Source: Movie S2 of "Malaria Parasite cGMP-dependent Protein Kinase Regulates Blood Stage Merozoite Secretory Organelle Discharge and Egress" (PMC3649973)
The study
The authors use drugs and an inhibitor-resistant mutant to examine what the parasite's cGMP-dependent protein kinase (PfPKG) does in egress, the exit of Plasmodium falciparum merozoites from infected red blood cells. Schizonts are the late, multinucleated stage in which daughter merozoites form.

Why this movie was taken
Purified schizonts at the 13-14 nuclei stage were cultured for 7 h with compound 1 (C1), a reversible PfPKG inhibitor, then washed, put in fresh warm medium without C1 but with the cysteine protease inhibitor E64 (50 µM), and filmed at once. A companion movie shows schizonts washed into medium without E64. The strain is not stated for this movie; it is probably wild-type 3D7. Single panel, differential interference contrast (DIC), 100× oil objective, 37°C, no fluorescent marker. Images were taken every 5 s; the printed clock runs from 00:00:00 to 00:30:25, about 30 min. Scale bar 10 µm.

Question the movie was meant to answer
What do the schizonts do during the 30 min after C1 is removed, when E64 is present?

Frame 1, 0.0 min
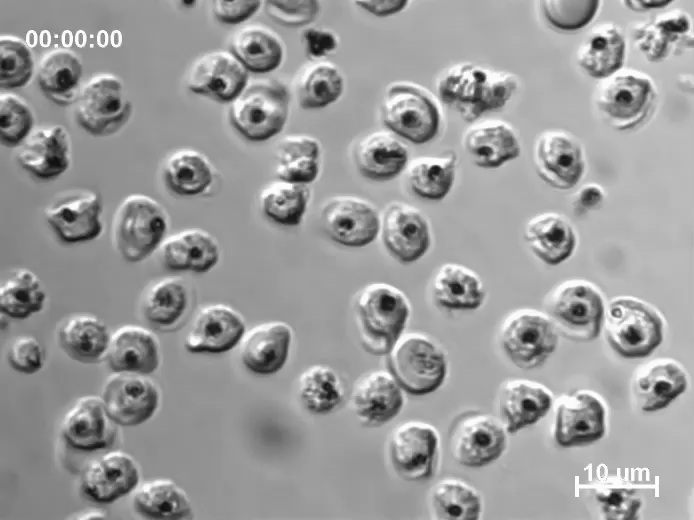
Each infected red cell is a nest of compartments: the host membrane and remaining cytoplasm surround a parasitophorous vacuole, whose membrane encloses the schizont and its forming merozoites. The compact dark body in most cells is haemozoin, the crystallised haem left from haemoglobin digestion and gathered in the digestive vacuole.

Other work shows that, late in this stage, cGMP activates PfPKG, which triggers release of the protease SUB1 into the vacuole. SUB1 then processes SERA proteins and merozoite surface proteins, the vacuole membrane breaks down, and the red cell membrane ruptures. C1 holds parasites upstream of SUB1 release while they continue to mature, so washing it out should let a backlog proceed nearly together. E64 should block a later, cysteine protease-dependent step, probably host membrane opening, separating the early events from final escape.

At time zero most schizonts are still intact. Many are angular or lobed around one pigment mass, and several keep a smooth crescent of host cytoplasm beside the parasite, so the vacuole does not yet fill the cell. Individual merozoites are not clearly resolved, though granular cells suggest segmentation. Stage varies somewhat, and a few ragged clumps look already damaged or ruptured. A single frame cannot show whether PfPKG has resumed signalling.

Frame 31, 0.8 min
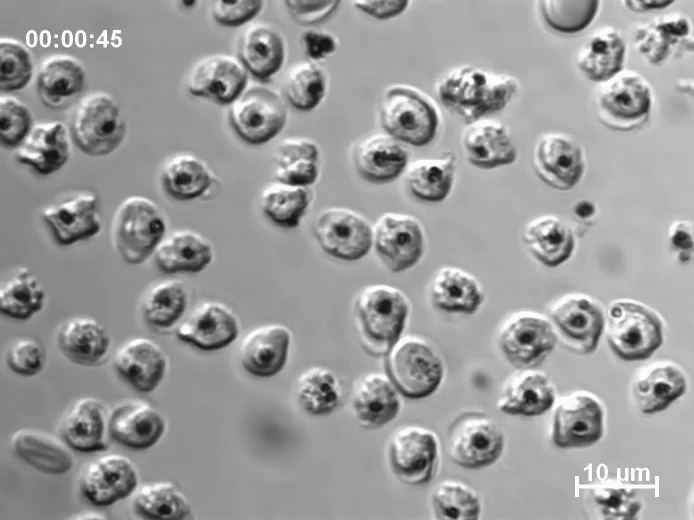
No schizont visibly advances toward egress in these first 45 s: none ruptures, releases merozoites or lasts through a rounding change, and haemozoin stays compact in most cells. The cells mainly jostle and roll in the fresh medium. One schizont near the centre tumbles against its neighbour and shows a more angular profile, which a turn of the cell explains without any change in its membranes.

This quiet period fits a lag in which C1 must leave the parasite, PfPKG must regain activity, and SUB1 must be discharged and cleave its targets. DIC cannot show those steps, so signalling may already have restarted. The free haemozoin clump drifting with a faint tag is probably the remains of a schizont that broke before filming.

One correction: the pale crescent beside a schizont at the lower left edge drifts off as a separate flattened body, probably a red cell or ghost, so not every crescent is host cytoplasm.

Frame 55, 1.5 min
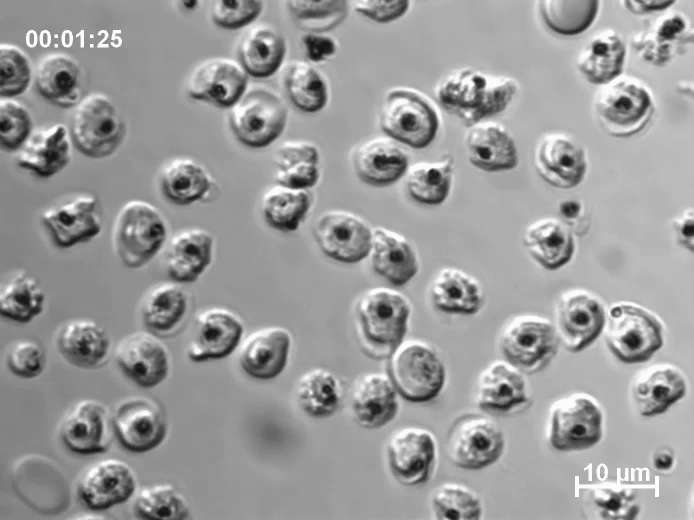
The schizonts are still held before egress at 85 s after filming began: no vacuole or host membrane visibly opens, no merozoites escape, and no cell takes on a lasting rounded form. Signalling may be recovering underneath, but nothing yet shows mechanically.

The changes in outline come from cells turning. The angular schizont near the centre keeps rolling against its neighbour, its pigment moving with it. Another, below the touching pair at the right, tips over and exposes rounded lobes of roughly merozoite size around its haemozoin. These are probably daughter merozoites already formed or nearly so, consistent with C1 blocking exit while letting development continue, rather than new segmentation within 40 s.

The pale body at the lower left turns from edge-on to a faint, pigment-free oval. Its low contrast beside the intact red cell at the top right favours a ghost that has lost its haemoglobin, although DIC cannot show when it lysed.

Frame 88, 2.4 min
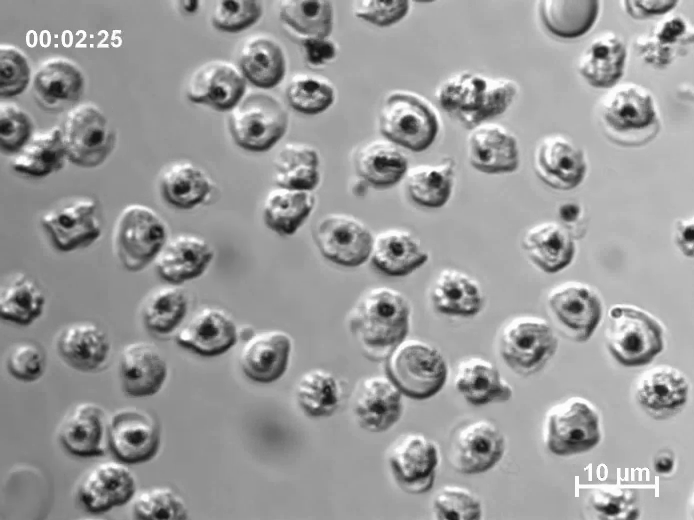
The population is still mostly held before egress: no host membrane ruptures and no merozoites burst out, although one or two cells may be starting to change. The best candidate is the schizont near the right edge, below the large teardrop-shaped one. Its smooth, pear-shaped outline rounds up and separate merozoite-sized bodies appear around its haemozoin between about 1:55 and 2:20. A small body at its side keeps its place beside the pigment during the change, so a simple roll is a weaker explanation, though not excluded. Vacuole swelling or loss of its membrane could free merozoites to spread like this; so could the final separation of merozoites inside an intact vacuole. Whether the form lasts is the next test. The central schizont also goes from angular to rounder and more granular; the blurred bulge on its side is probably a drifting particle.

Elsewhere, rolling still explains most changes. The crescent-bearing schizont at the upper right turns to show its pale host cytoplasm as a wider band, so its two compartments remain distinct. A few small bodies of roughly merozoite size drift in out of focus, with no visible source cell; they may be merozoites or debris from earlier breakage.

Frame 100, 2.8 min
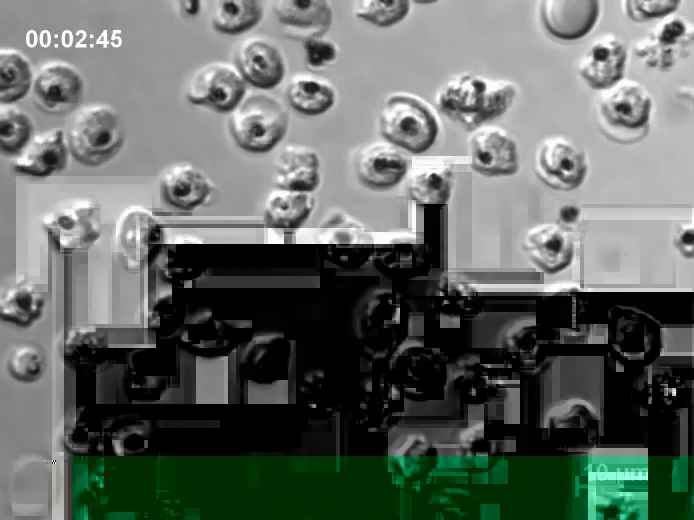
The schizonts still appear held before egress: no host membrane opens and no merozoites burst out in the cells that can be followed. Corrupted image data hide much of the lower field at 2:45, so many cells there can be read only to 2:35.

The schizont near the right edge keeps its round, granular form to 2:35. That makes a passing roll somewhat less likely, but ten seconds cannot establish that its vacuole has swollen or broken. The central schizont's side bulge separates as a small free body, supporting a drifting particle over a membrane bleb. A smooth crescent remains beside that parasite, probably host cytoplasm, so its vacuole does not yet appear to fill the red cell.

At the upper left, a schizont goes from oval to rounder as it parts from its ragged neighbour. Early vacuole swelling is possible, but turning fits equally well. PfPKG signalling may be recovering unseen.

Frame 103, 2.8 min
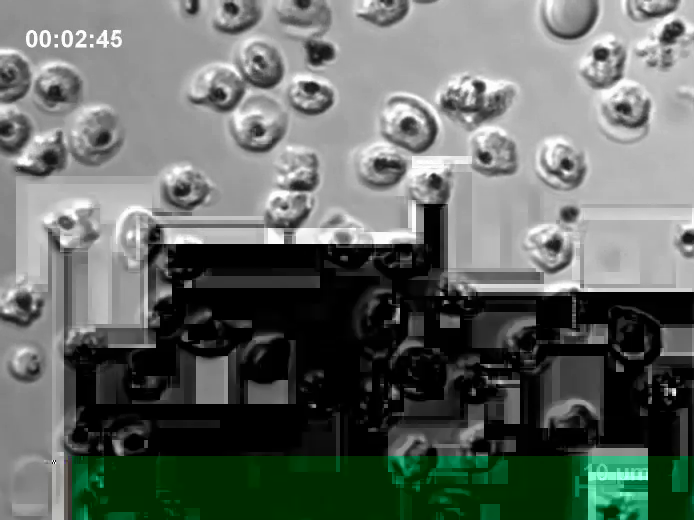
The schizonts cannot be said to have done anything new here: this frame repeats the previous one, with the clock still at 2:45 and the same image corruption over the lower field. The unchanged outlines and haemozoin positions are therefore not evidence that PfPKG signalling is still stalled, or that the vacuoles are holding.

In the readable upper field, the schizonts remain unruptured apart from the ragged, already damaged clumps, and several still have a smooth rim or crescent around or beside the parasite, probably host cytoplasm outside an intact vacuole. The possible early changes, the rounding at the upper left and the granular schizont near the right edge, stay unresolved. Whether either lasts, as vacuole swelling or breakdown would and a passing roll would not, has to be judged from later readable frames.

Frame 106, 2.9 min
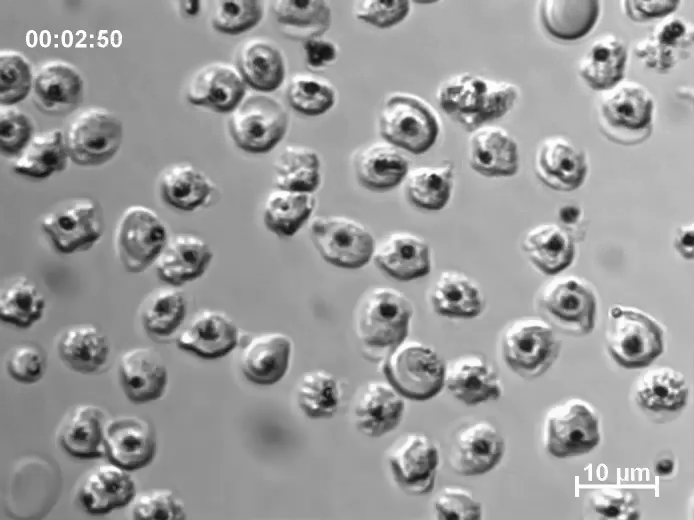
The schizonts have come through the corrupted stretch still held before egress. With the lower field readable again, the parasites there remain discrete, mostly with compact haemozoin, and no fresh burst of merozoites lies between them. Most of that area was hidden, so its apparent change is recovery of the image, not biology.

The granular schizont near the right edge still shows merozoite-sized bodies around its pigment, roughly 50 s after it first looked round. That persistence weakens the passing-roll explanation, but does not show whether its vacuole has opened. Similar granular cells below the centre probably also contain well-formed merozoites. In contrast, a smooth-rimmed neighbour beside them keeps a broad clear zone around its off-centre parasite, probably host cytoplasm outside an intact vacuole.

At the upper left, the rounder schizont lies against its ragged neighbour again without visibly enlarging further, so turning remains as likely as swelling. PfPKG signalling may be restarting, but no synchronous response is visible yet.

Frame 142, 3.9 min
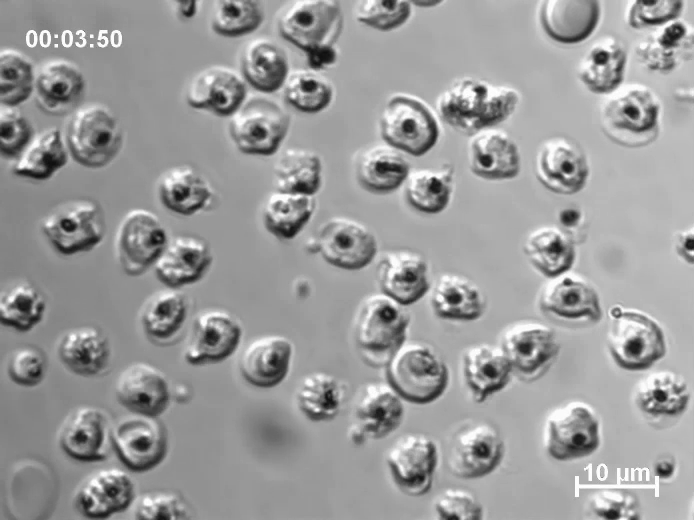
The schizonts remain held before egress almost four minutes into filming: none ruptures or takes on a lasting swollen form, so any recovery of PfPKG signalling still has no clear mechanical result.

The angular schizont near the centre draws into a point toward its neighbour, then within about 30 s looks rounder and lobed as it slides onto the cell below. The granular parasite beside the smooth-rimmed cell likewise swings away, showing a short tail. Pigment and outline shift together, so rolling of irregular, still-constrained cells explains both better than vacuole breakdown. At the top, another schizont exposes its haemozoin within 10 s, too abruptly to be read as maturation.

The granular schizont near the right edge keeps its form without enlarging, almost two minutes after it first looked round. That makes it more likely a well-segmented parasite than one progressing through egress. The small bodies near several cells drift in from the medium, and no cell is seen releasing them.

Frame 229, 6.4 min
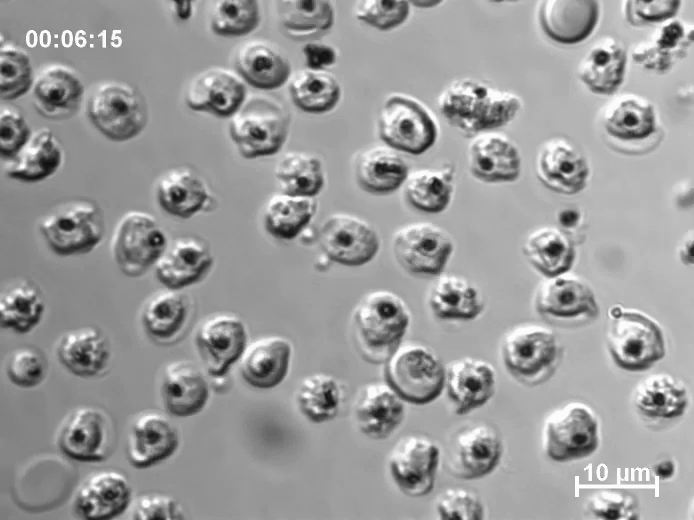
The schizonts are still held before egress at 6:15. No host membrane opens and no merozoites scatter, so any restored PfPKG activity has yet to produce a visible break, and E64's later block remains untested.

The tailed schizont left of centre swings its narrow extension downward and keeps it through several turns. That suggests a stable deformation of the infected cell, which has not rounded up. The small body at its tip was not released there: it was already free beside the schizont below at 3:50, reached the tail within about a minute and stayed close. Another free body drifts in beside the oval schizont near the centre.

The central schizont rolls off the cell below and shows a smoother face with a pale margin, probably host cytoplasm outside the vacuole. At the upper left, the schizont leaves its ragged neighbour and looks rounder but no clearly larger. Its rounding could be early vacuole swelling, but turning remains sufficient. Strongly lobed schizonts keep their merozoite clusters around haemozoin, consistent with segmented parasites awaiting exit.

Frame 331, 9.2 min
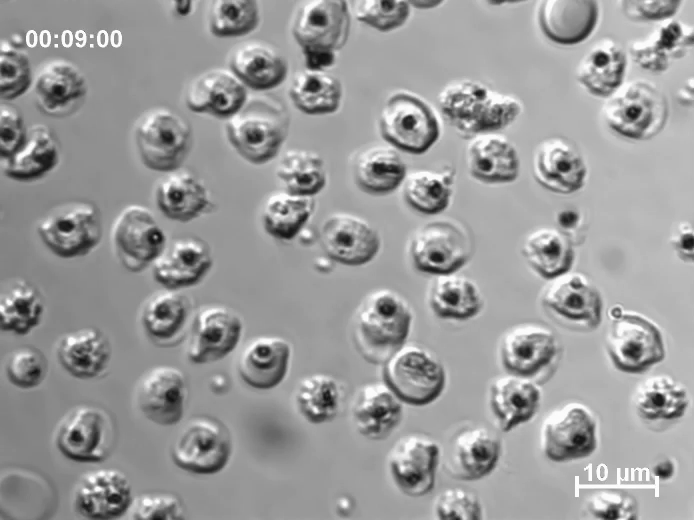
The schizonts are still held before egress nine minutes into filming. No host membrane opens and no merozoites scatter, but one changes abruptly inside: near the lower-left corner, the smooth-faced schizont turns coarsely beaded between about 7:15 and 7:40, with merozoite-sized bodies around its haemozoin. The outline does not collapse and the form persists to 9:00. Merozoites may have finished separating in an intact vacuole, or its membrane may have given way; a turn onto a lobed face also remains possible.

The central schizont turns from an angular face to a round outline, with a broad pale crescent opening beside the parasite after about 7:40. This is probably host cytoplasm outside a vacuole that does not fill the cell. Rolling explains it, though some rounding of the red cell cannot be excluded. The upper-right crescent swings from below the parasite to its side, as a turning cell would show.

The tailed schizont swings its extension away, leaving the small free body behind, which confirms the two were not joined. In its teardrop neighbour, haemozoin shifts between 8:00 and 8:30 while the outline barely changes. The parasite may have turned inside its host, or the whole cell about its long axis.

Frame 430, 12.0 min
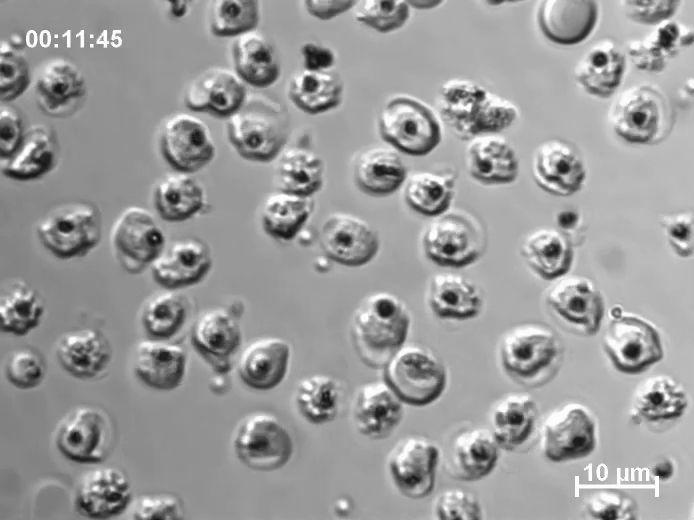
The schizonts are still held before egress nearly 12 minutes after filming began: none opens its host membrane or lets merozoites scatter. One more becomes visibly segmented. The upper cell of the stacked pair left of the top centre loses its angular, blurred face and shows discrete merozoite-sized bodies around haemozoin by about 9:35, and keeps them to 11:45. Its neighbours stay equally sharp, so focus does not explain this. A turn still could, and beading alone does not show that the vacuole has opened.

Two schizonts at the lower left keep tumbling. One goes from oval to boxy as it meets its neighbour; the other drifts toward the centre, passes through an angular face, and looks round with a clear lower zone only at 11:45. Rounding could precede rupture, but one look amid such rolling is not enough. A pointed schizont at the lower right also appears rounder with a pale margin, and its partner, now separate, shows a broader host-cytoplasm crescent. Turning could explain both.

The tailed schizont swings its extension back to the free body, so this is renewed contact, not release. Haemozoin in its teardrop neighbour returns inward by about 10 minutes but keeps shifting slightly inside a steady outline, so its pigment or parasite is less firmly held than in most cells.

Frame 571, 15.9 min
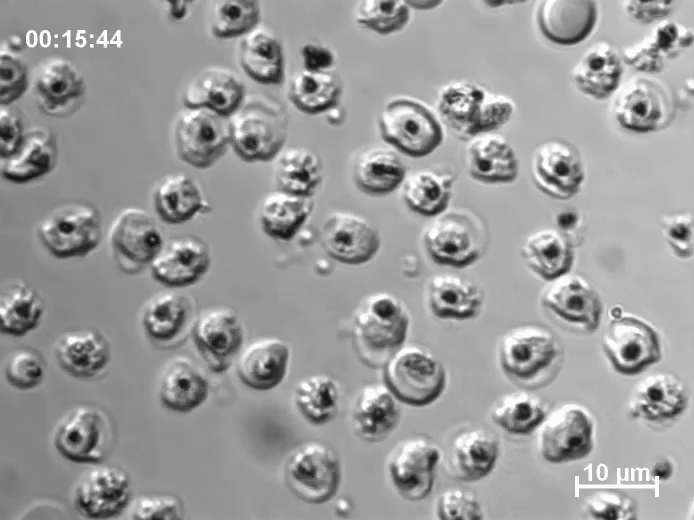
The schizonts are still held before egress nearly 16 minutes into filming. No host membrane opens and no merozoites spread out, so the lag before any visible effect of restored PfPKG signalling continues and E64's later block remains untested.

The best candidate for an early change is the boxy schizont at the lower left, which becomes round between about 13:04 and 13:45 and stays so for two minutes. Vacuole swelling could do this, but it does not visibly enlarge, and it was sliding past its tailed neighbour, so a turn that has settled is still enough.

The other candidates weaken. At the lower right, a schizont that looked round with a pale margin becomes a pointed spindle by about 14 minutes. The schizont that had drifted toward the centre keeps tumbling, looking flatter around 15 minutes and round again by 15:44. Reversible outlines like these fit rolling rather than membrane breakdown. The strongly lobed schizonts keep their merozoites packed around haemozoin.

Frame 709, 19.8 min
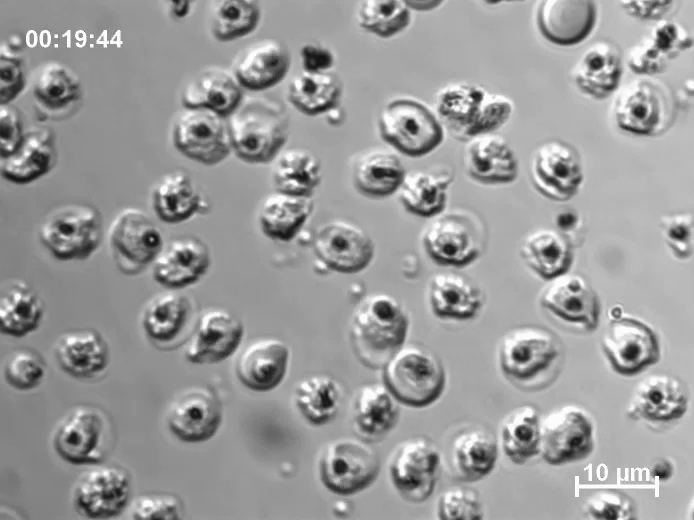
The schizonts are still held before egress almost 20 minutes into filming: no host membrane opens and no merozoites scatter. In the companion movie without E64, the first schizont scatters its merozoites by 7:55 and many have done so by 16:30, so the silence here already fits a block of escape. It need not be only the last step: in other work E64 also delays vacuole rupture [PMC5500368].

The drifting schizont below the centre now gives a useful test: round at 15:44, it narrows to a thin, cupped profile by 18:24, then looks round again with a broad clear zone at 19:44. A cell swollen into a sphere would look round from every side, so this one is still flattened, and its roundness is a face-on view.

The formerly boxy schizont at the lower left remains the better candidate. It stays mostly round as it drifts free of its neighbours and now has a pale margin around the parasite, probably host cytoplasm, which argues against a vacuole filling the cell. The lower-right spindle has looked rounder since about 17:47, and the schizont above the upper-left cluster turns smoothly oval only at the end. Rolling could explain both. Strongly lobed schizonts keep their merozoites around haemozoin.

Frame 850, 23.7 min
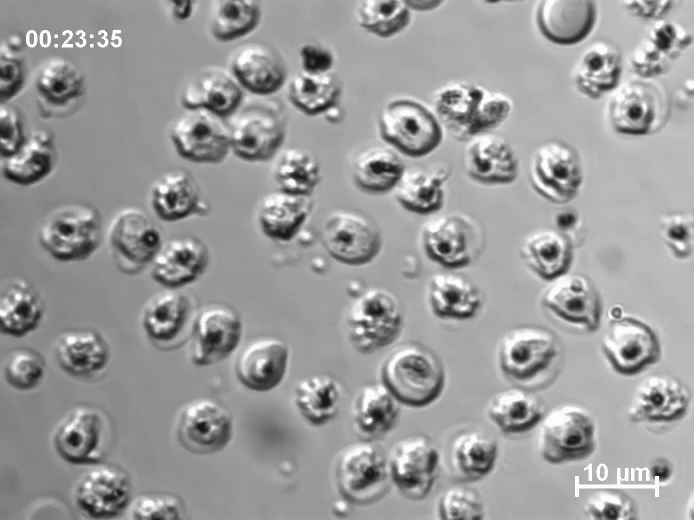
The first strong sign of egress appears just below the centre, where one schizont abruptly loses its two-compartment form. Until 23:19 it kept a broad, smooth zone of host cytoplasm below the parasite and leaned on its round neighbour. By 23:30 that zone is almost gone, the outline has rounded and drawn away from the neighbour, and merozoite-sized bodies stand out around the haemozoin. Vacuole breakdown, with leakage of host cytoplasm through a permeable red cell membrane, would explain a change this fast. In other work, loss of DIC contrast with newly distinct merozoites marks vacuole rupture and coincides with permeabilisation of the red cell membrane [PMC5500368]. That implies PfPKG and SUB1 have acted in this cell, though nothing here reports either. The merozoites do not scatter, as E64's later block would predict; a thin outline, probably the host membrane, still encloses them. A sudden roll remains possible, so persistence is the test.

Other changes still fit rolling. The drifting schizont near the bottom becomes granular by 23:04 but keeps a pale host crescent, and the lower-right spindle only reorients. Most schizonts remain held, so any release from C1 is not synchronous.

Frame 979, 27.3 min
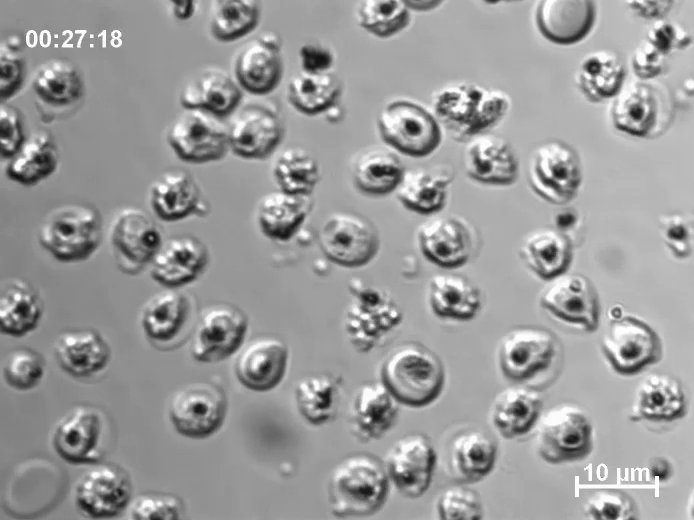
The schizont just below the centre now passes through the clearest step of egress. At 23:35 its merozoites were still packed inside a rounded outline. By 23:55 they are discrete bodies, and by about 24:06 they form a grape-like cluster with the haemozoin pushed to one edge, probably within the residual body. They then jostle: the cell's frame-to-frame change stays about three times its earlier level. The change persists for three minutes, so a roll no longer explains it. Vacuole breakdown and loss of host cytoplasm would, implying that PfPKG and SUB1 have acted in this cell.

The merozoites do not move apart. In the companion movie without E64, a schizont going through the same step scatters well within a minute, so here something holds them, most likely a leaky host membrane that E64 has kept from opening. A thin outline surrounds the bodies at first and is later traceable only as a faint arc on one side; adhesion between merozoites is possible.

A weaker candidate lies above the crescent-bearing cell at the upper right. Between 26:17 and 26:38 large discrete bodies appear beside its haemozoin, but it keeps its outline and contrast. Most other schizonts remain held; the drifting one at the lower left still rolls within its pale host rim. The empty ghost entering nearby drifts in from the edge. One clear responder among dozens suggests uneven maturity, slow recovery from C1 or a delay imposed by E64.

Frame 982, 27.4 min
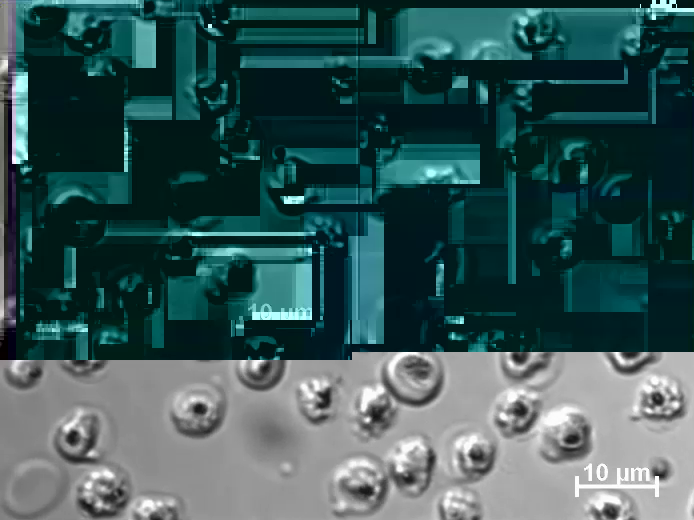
The schizonts show no new step toward egress in these five seconds, but only the lowest third of the field can be read because the image data above it are corrupted. The grape-like merozoite cluster just below the centre lies in the lost area, so this frame cannot show whether its merozoites are still held together, as E64's later block would predict, or have begun to separate.

In the readable strip, the schizonts keep their outlines and compact haemozoin, and no host membrane opens. The granular schizont near the right edge still packs its merozoite-sized bodies around its pigment, and several neighbours keep a pale rim, probably host cytoplasm outside an intact vacuole. Five seconds of stillness is too short to show that these cells remain held upstream of SUB1 release. It neither strengthens nor weakens the reading of one clear responder among mostly unruptured schizonts.

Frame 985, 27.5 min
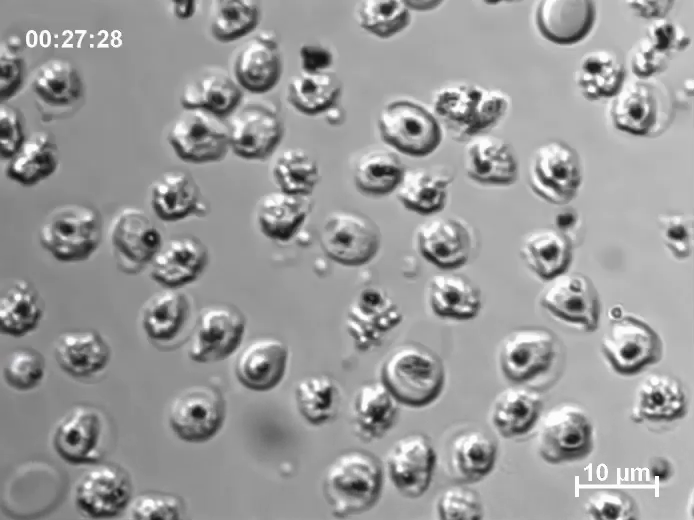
The merozoites of the one clear responder are still held together. With the upper field readable again, its grape-like cluster just below the centre keeps discrete bodies on one side and haemozoin at the opposite edge, about three minutes after it took this form. Unhindered merozoites would be expected to disperse well within that time, so the cluster fits vacuole breakdown followed by a block at host membrane opening, as E64 should cause. Only a faint arc beside the bodies hints at the membrane, so adhesion between merozoites remains possible. A few small free bodies lie nearby, but none is seen leaving the cluster.

No second schizont has clearly joined it. The upper-right candidate is coarsely beaded but has not collapsed. The teardrop cells, the crescent-bearing cells and the granular schizont near the right edge keep their outlines and pigment positions, and no new host membrane opens. The return of the upper field is image recovery, and these few seconds say little about whether PfPKG signalling is advancing in the others.

